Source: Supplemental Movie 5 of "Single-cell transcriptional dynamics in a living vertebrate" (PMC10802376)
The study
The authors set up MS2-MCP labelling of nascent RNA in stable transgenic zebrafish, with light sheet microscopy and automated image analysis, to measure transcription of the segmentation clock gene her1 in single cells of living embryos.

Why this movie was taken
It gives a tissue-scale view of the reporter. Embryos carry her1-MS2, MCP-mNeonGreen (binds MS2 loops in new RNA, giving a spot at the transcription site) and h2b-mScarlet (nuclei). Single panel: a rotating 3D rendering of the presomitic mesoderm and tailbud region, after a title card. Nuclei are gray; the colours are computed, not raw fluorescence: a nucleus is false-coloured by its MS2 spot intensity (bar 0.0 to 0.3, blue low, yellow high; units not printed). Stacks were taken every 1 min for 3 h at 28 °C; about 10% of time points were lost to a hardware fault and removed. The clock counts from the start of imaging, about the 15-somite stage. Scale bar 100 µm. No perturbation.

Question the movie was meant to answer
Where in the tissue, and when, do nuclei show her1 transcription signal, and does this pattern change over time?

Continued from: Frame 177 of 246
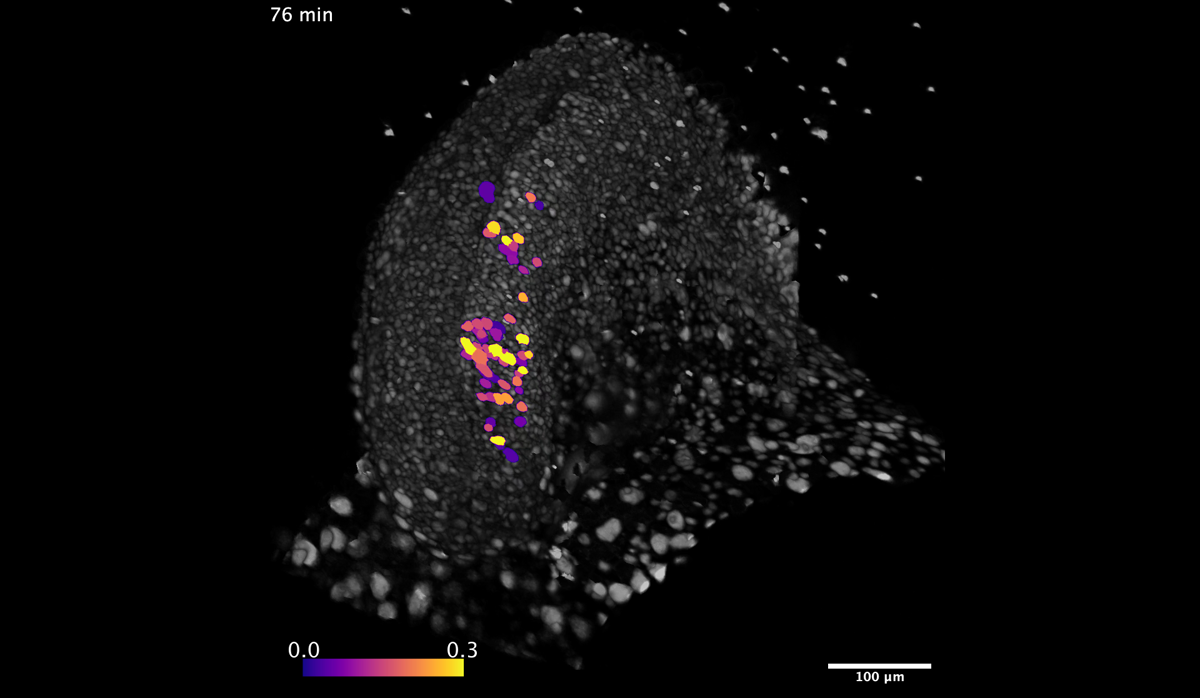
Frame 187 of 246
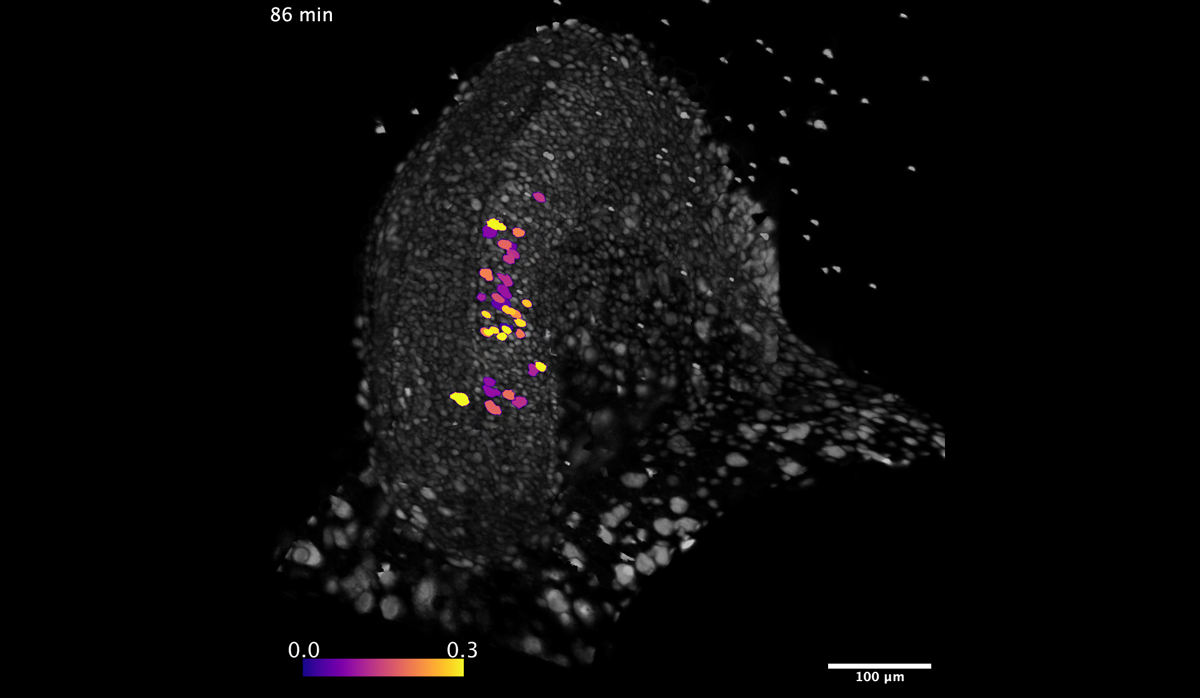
The posterior cells are ending their third her1 pulse, while cells ahead of them switch on, so the wave moves headward by gain at its front as well as loss at its rear. From 78 min, weakly active nuclei appear in the gap below the anterior stripe, and by 83–84 min they form an almost continuous chain to it. Behind them the zone thins, with total active nuclei falling from about 60 to 40, and its crowded part moves roughly 50 µm headward by 86 min. Nearby nuclei move much less.

This bridge resembles the first cycle rather than the second, so gap filling varies between cycles. Weak signals probably reflect cells just beginning to load polymerases.

By 86 min a silent gap separates the main zone, whose rear still holds strong spots, from about eight posterior nuclei. These are probably late-repressed cells, since the next onset is expected near 95 min. The few spots closer to the tail come and go without recruiting neighbours. The anterior stripe persists at about eight nuclei.

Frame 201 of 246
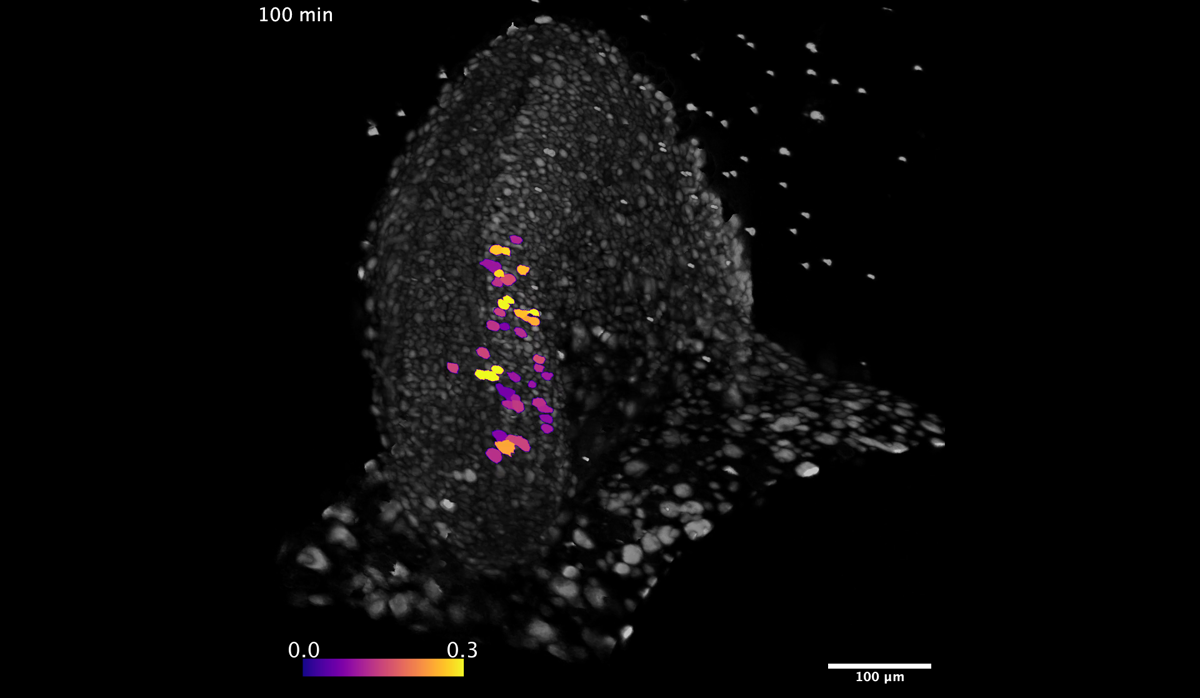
The posterior cells complete their silent phase and begin a fourth her1 cycle. The eight posterior nuclei seen at 86 min are mostly off by 91 min, supporting late repression, and posterior transcription stays nearly absent until 94 min. A few nuclei switch on at 95 min, about ten, mostly weak, are active by 97 min, and about 25 by 100 min. They extend tailward and along the tissue's edge, as expected if repression lifts in many cells within minutes and polymerases are only starting to load. The third cycle began accumulating near 68 min, so this one lasts about 28 min on the clock; all the nuclei shift abruptly near 70, 76, 78 and 85 min, where time points were probably lost, so its true length is probably just over 30 min.

Further toward the head, the old anterior stripe fades by about 95 min. The third pulse is taking its place: its strong spots hold nearly the same position from 86 to 98 min, then thin out, while cells just ahead brighten. This long stay fits the slowing of single-cell oscillations reported as cells mature anteriorly (PMC11643631), with Her1/Her7 repression probably arriving later there.

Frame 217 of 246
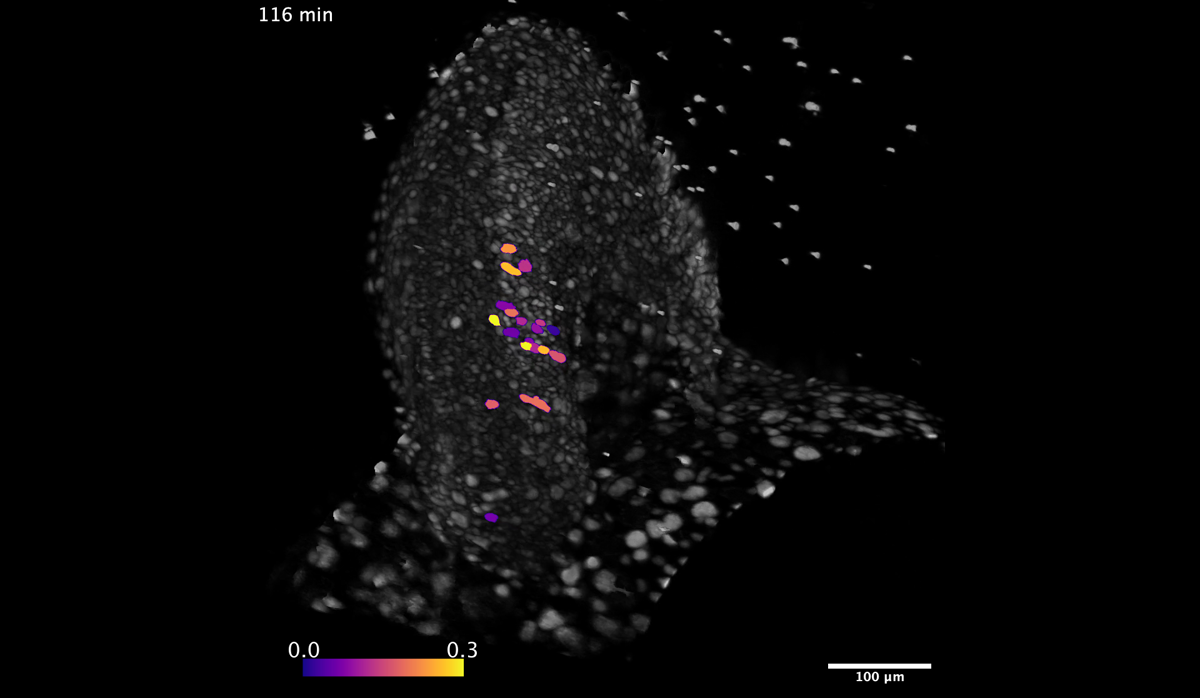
The posterior cells end their fourth her1 pulse after a short, weak burst. Active nuclei in the main zone peak near 30 at 103 min, mostly with weak spots, and at 105 min the tail-end cells are nearly all silent. Earlier pulses reached 60 to over 100 nuclei and took about 10 minutes to decline. Fewer cells loading polymerases together, probably from weaker synchrony, could explain this. Bleaching might also push weak spots below detection, although some nuclei still reach the top of the intensity scale.

The surviving wave moves about 50 µm headward by 116 min and narrows into a compact band, falling to about a dozen nuclei at 111 min, then recovering with strong spots. It is probably becoming the next anterior stripe, since the third pulse ahead of it has almost vanished by 108–111 min.

A short row of posterior nuclei switches on by 113 min and persists. The next onset is expected nearer 126 min, so these are probably out-of-phase cells. Three nuclei ahead of the band also brighten; whether they belong to the old or new wave is unclear.

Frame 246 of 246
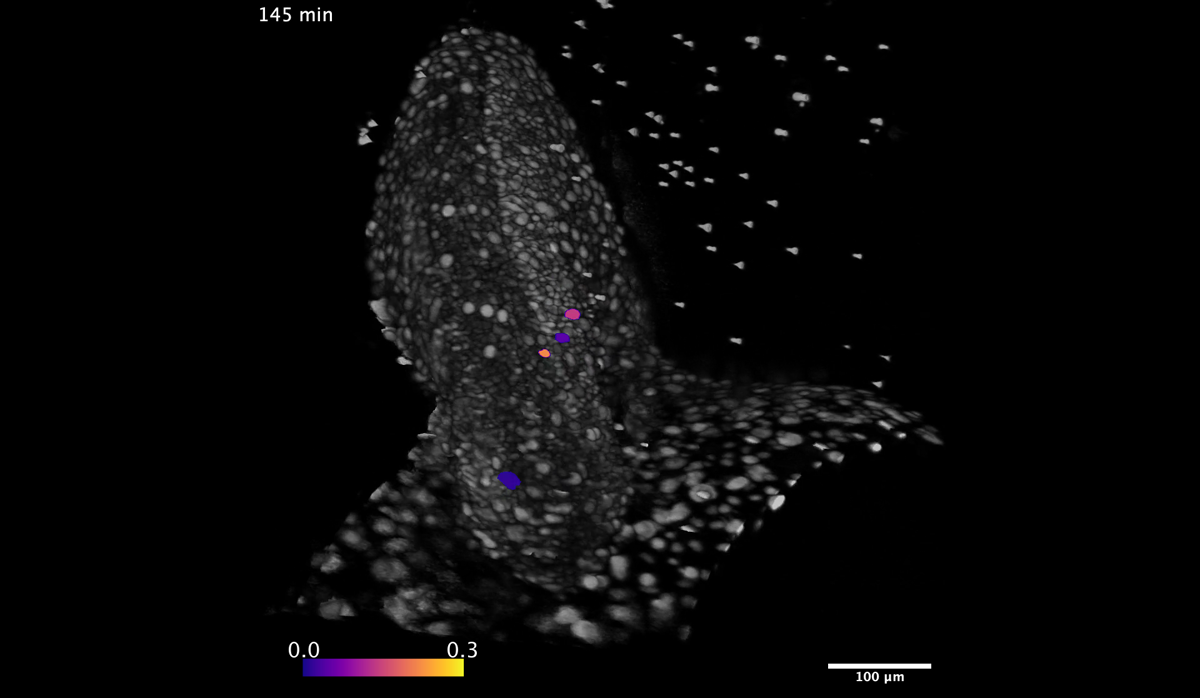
The posterior cells begin a fifth her1 cycle on schedule, but very few take part. The out-of-phase row falls silent by 119 min and posterior transcription is absent at 121 min. It restarts in two to four nuclei by 122–124 min, one of them strong, and reaches only about eight at 129–130 min. The last onset was near 96 min, so the interval is about 27 min on the clock, or a little under 30 with probable lost time points near 106 and 112 min.

The fourth pulse becomes the new anterior stripe: a compact group of 10–15 nuclei, several strong, creeps about 25 µm headward between 119 and 135 min, while the nuclei themselves move only about 4 µm. It dwindles to about six nuclei by 132 min, and the rest go silent together between 135 and 136 min; a shared arrest of cycling or a detection failure could explain so abrupt a loss. The nuclei ahead of it shut off first, so they probably belonged to the old wave.

By 140–145 min one to four nuclei remain active, the middle ones perhaps a headward-moving remnant of the fifth pulse. Posterior pulses have shrunk from 80–90 nuclei to eight while their timing held, so the oscillator probably continues. Fewer detectable cells could reflect bleaching, changing tissue depth as the tail reshapes, or real loss of transcription or synchrony. Strong spots remain common among the survivors, so uniform dimming alone is unlikely, but the movie cannot separate these causes.

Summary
Presomitic cells each run an oscillator. From other work, Her1/Her7 proteins repress their own genes after a delay, and transcription resumes as the proteins decay. Here, posterior cells repeatedly switched her1 on nearly together, with pulses starting near 15, 42, 68, 96 and 123 min, about 27 min apart on the movie's clock and about 30 min apart once probable lost time points are counted. Each of the first three pulses filled within about 5–8 min, then shut down over about ten minutes or more, often tail-first. Activity moved headward faster than nuclei, which drifted at most about 1 µm per minute, so it was a wave of switching, not migrating cells. Each of the first four pulses narrowed into an anterior stripe, which usually persisted while the next pulse began behind it. Neighbouring cells differed in spot strength throughout, as expected if initiation is bursty. Participation fell from 80–90 posterior nuclei in the first two pulses to about 50, 25–30 and then eight. By 145 min, four nuclei remained active. The tail's apparent narrowing comes mainly from the turning view; rendered from a fixed angle, the same embryo does not narrow in this way.

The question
Nuclei show her1 transcription in a band of presomitic mesoderm, from near the tailbud to an anterior stripe, and the pattern repeats as headward waves. The movie answers this clearly for where and how it changes over about the first 100 min: two zones at 23 min (frame 124), posterior clearance at 58 min (frame 159), headward progression at 86 min (frame 187), and fresh onsets at frames 116, 144 and 169. Later cycles are answered only partly, because few nuclei are detected (frame 246). Timing carries a caveat: the clock advances one minute per frame, although time points were removed. The nuclei jump unusually far between frames at about 13 to 16 places, including just before 41 and 44 min, as expected for the missing tenth, so clock intervals are about 10% too short.

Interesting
First, participation collapses while onset timing holds. Cells may be losing synchrony or transcription, or detection may be failing through bleaching or depth. The rotating view is not the cause, since the same fall appears from a fixed angle, and strong spots remain common among the survivors, so uniform dimming alone is unlikely. I am confident of the decline, not its cause. Starting imaging later in sibling embryos, with a constitutive MS2 control, would separate these.

Second, switch-on is faster than shutdown in the first three pulses. Release from repression may be shared, whereas Her1/Her7 may reach effective levels at different times in different cells. I am moderately sure; time lost near 41 and 44 min makes the second switch-on look more sudden than it was, but the asymmetry survives. Single-cell traces beside a tagged Her1 or Her7 protein would test it.

Third, small posterior groups fire out of phase, near 58, 86 and 113 min, without recruiting neighbours. These could be late-repressed or poorly coupled cells, showing how much disorder the tissue tolerates. I am fairly sure they occur, though segmentation errors could contribute. Tracking them through the next cycle, with and without the Notch inhibitor DAPT, would show whether coupling realigns them; treatment must be long, since 1.5 h of DAPT left the stripes intact in earlier work (PMC5989725).

